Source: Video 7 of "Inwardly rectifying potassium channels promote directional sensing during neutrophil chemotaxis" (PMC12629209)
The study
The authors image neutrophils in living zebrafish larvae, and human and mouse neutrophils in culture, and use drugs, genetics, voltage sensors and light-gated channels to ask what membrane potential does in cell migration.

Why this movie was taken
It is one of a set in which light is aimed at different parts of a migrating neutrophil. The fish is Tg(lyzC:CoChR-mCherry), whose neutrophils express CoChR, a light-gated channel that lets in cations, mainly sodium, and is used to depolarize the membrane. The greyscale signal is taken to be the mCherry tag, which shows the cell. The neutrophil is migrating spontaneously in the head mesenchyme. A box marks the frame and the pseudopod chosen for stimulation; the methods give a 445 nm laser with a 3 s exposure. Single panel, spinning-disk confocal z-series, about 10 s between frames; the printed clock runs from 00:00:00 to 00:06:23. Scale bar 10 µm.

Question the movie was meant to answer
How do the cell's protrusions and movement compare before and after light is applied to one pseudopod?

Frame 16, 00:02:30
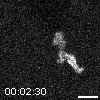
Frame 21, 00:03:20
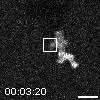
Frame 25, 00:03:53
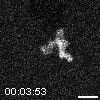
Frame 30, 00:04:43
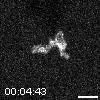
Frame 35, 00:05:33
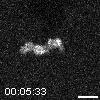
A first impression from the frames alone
After one brief light pulse on a faint side lobe, that lobe becomes the front and the competitors are lost one after the other. Frames: the boxed lobe was one of the smallest protrusions at 00:03:20. It reached about 12 µm from the shaft by 00:04:43. The lower branch was mostly absorbed by 00:03:33, but the upper head withdrew mainly between 00:04:53 and 00:05:13. Knowledge: channelrhodopsins of this type close well within a second of light-off, so the channel was not open during most of this. Inference: a short depolarization or sodium entry could bias Rac/PI3K competition, and feedback could then sustain the choice. The lobe was already growing before light, so selection of an existing pseudopod fits better than creation of a new one.

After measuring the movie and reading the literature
Lit side lobe becomes front; already reported
In one living zebrafish neutrophil, a small side lobe that was already growing became the cell's front after a blue-light pulse, as the paper itself reports, but the same cell had changed fronts without light minutes earlier.

The test that would settle this, unlit or CoChR-negative lobes of similar size, cannot be run from these files, and I found none in the paper for this assay. What follows is one lit lobe in one cell.

A migrating neutrophil often carries several pseudopods and follows one. Blue light was aimed at a faint lobe on the left flank. The first reader is right that this lobe became the front. It covered about 10 µm² in the boxed frame, 65 at 04:43 and 110 at 05:33, with its tip 12.5 µm from the shaft at 04:43; the growth holds at four thresholds. Light did not create it: the edge was already advancing at 3-4 µm/min.

The story of rivals falling one after another needs correcting. The upper head stalled at 02:40, forty seconds before light. The lower branch was the front of frame 1, static since the start. Its shrinkage falls largely on the labelled 3 s step at the pulse, which carries the shape change of three or four ordinary frames; Methods say acquisition was paused there. The steepest loss of head area falls on another outsize step, at 05:03, where a hidden gap is my inference.

Without light, the leading branch changed in 2 of 2 cells examined before their box frame. In this cell the head grew from nothing above y=20 µm to 31 µm² while the older tip stayed fixed. In Video 9 the upper-right branch shrank from 34 to 4 µm² while the lower one took over. This fits published pseudopod start-stop behaviour. Against my reading, the unlit bud was slower, 1.6 then 4-5 µm/min, than the lit lobe at 6-7, and part of its rise sits on an outsize step. In Video 8 a lit flank gave only a short-lived nub.

The paper already reports the result. The Fig 4C 'bifurcate' row is this cell, and 8 of 10 randomly chosen protrusions became dominant. It also gives the channel's 20 ms closing time and a whole-cell voltage signal that recovered in about 20 s; the authors told reviewers that localized depolarization was not observed. A transient nudge sustained by front-rear feedback is plausible, and winner-take-all choice is known from optogenetic PI3K work, but Rac and PI3K are not imaged here. Pertussis toxin blocked light-induced protrusions, 0/12 against 9/10, in a different assay.

The takeover is real and already in print. The causal claim rests on the paper's count, not on this cell. What remains is a narrow, untested thought: light may matter most when the front has stalled and a rival lobe is already growing.

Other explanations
1. Spontaneous front switching, light irrelevant in this cell (about 50%).
For: 2 of 2 cells. V7: head area above y=20 went from 0 (f1-10) to 31 µm² (f17) while the old left tip stayed fixed. V9: upper-right area 33.8 to 10.7 to 4.4 µm² and lower area 22 to 46 to 65 over f10, 12, 13, up to the box frame.
Against: the unlit V7 bud was slow for its first 90 s (1.6 µm/min), part of its rise falls on the f10-11 step, and the lit lobe was faster; paper's 8/10.

2. Box placed on a growing protrusion (about 40%, overlaps 1). For: growth before light. Against: text says chosen at random.

3. Clock gap exaggerates the 3 s step at light (about 90%). For: f21-22 excess, Methods pause, V8 f12-13 = 28 vs median 7 µm². Against: V9's step (19.8) is no larger than its neighbours. It does not explain the later growth.

4. Blue light or heat, not the channel (about 10%). Against: PTX block; mCherry control keeps moving in Fig S3F. For: a reviewer saw an earlier control appear to stall. No focal CoChR-negative control found.

5. Osmotic effect of sodium entry (about 10%): raised by a reviewer, untestable here.

6. Focus or bleaching (<5%): area and total signal stable across the pulse.

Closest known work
Nearest: PMC12629209 (source, opened): same cell, same claim, 8/10. Left over: the head's stall before light, the fate of each competitor, and the outsize time steps.
PMC10553818 (Town & Weiner 2023, passages opened): competing optogenetic PI3K spots in HL-60 cells, winner-take-all turning, insensitive backs, local Rac negative feedback. Same competition logic; differs in input (PI3K, not voltage), cell and setting.
PMC7725310 (pseudopod START/STOP 2020, passages opened): about 4000 pseudopods including neutrophils; an extending pseudopod inhibits a second and stops mainly with size. Fits the unlit stall and replacement; no light.
PMC5614560 (Fritz-Laylin 2017, passages opened): HL-60 pseudopods increase at turns in collagen; no stimulus.
PMC12088397 (abstract only): model of pseudopods competing for finite actin.
PMC4280105 (abstract only): local optogenetic membrane-potential change and yeast polarity; no pseudopods.

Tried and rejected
First segmentation failed on f32-40 (background region contaminated); replaced. Duplicate frames: none. Stage shift at f10-11: unlikely, old left tip moved about 0.5-1 µm while the upper tip moved 3 µm. 'Upper bud' region of a check (y<26.5, x<34) includes part of the old tip at f1 and later the shaft, so its 5.5 to 65 µm² overstates the bud; replaced by head area above y=20 (0 to 31; 28-34 at f17 across thresholds). 'Competitors lost one after another because of the pulse': rejected as stated. V10 mCherry cell as negative control: rejected, whole-cell light, no competing lobes. V8 flank response as a clean nub measure: the fixed region also contains the cell body, so only the rise and fall is used. Searches for the PI3K/PA-Rac zebrafish study cited as Yoo 2010 did not return it; not read.

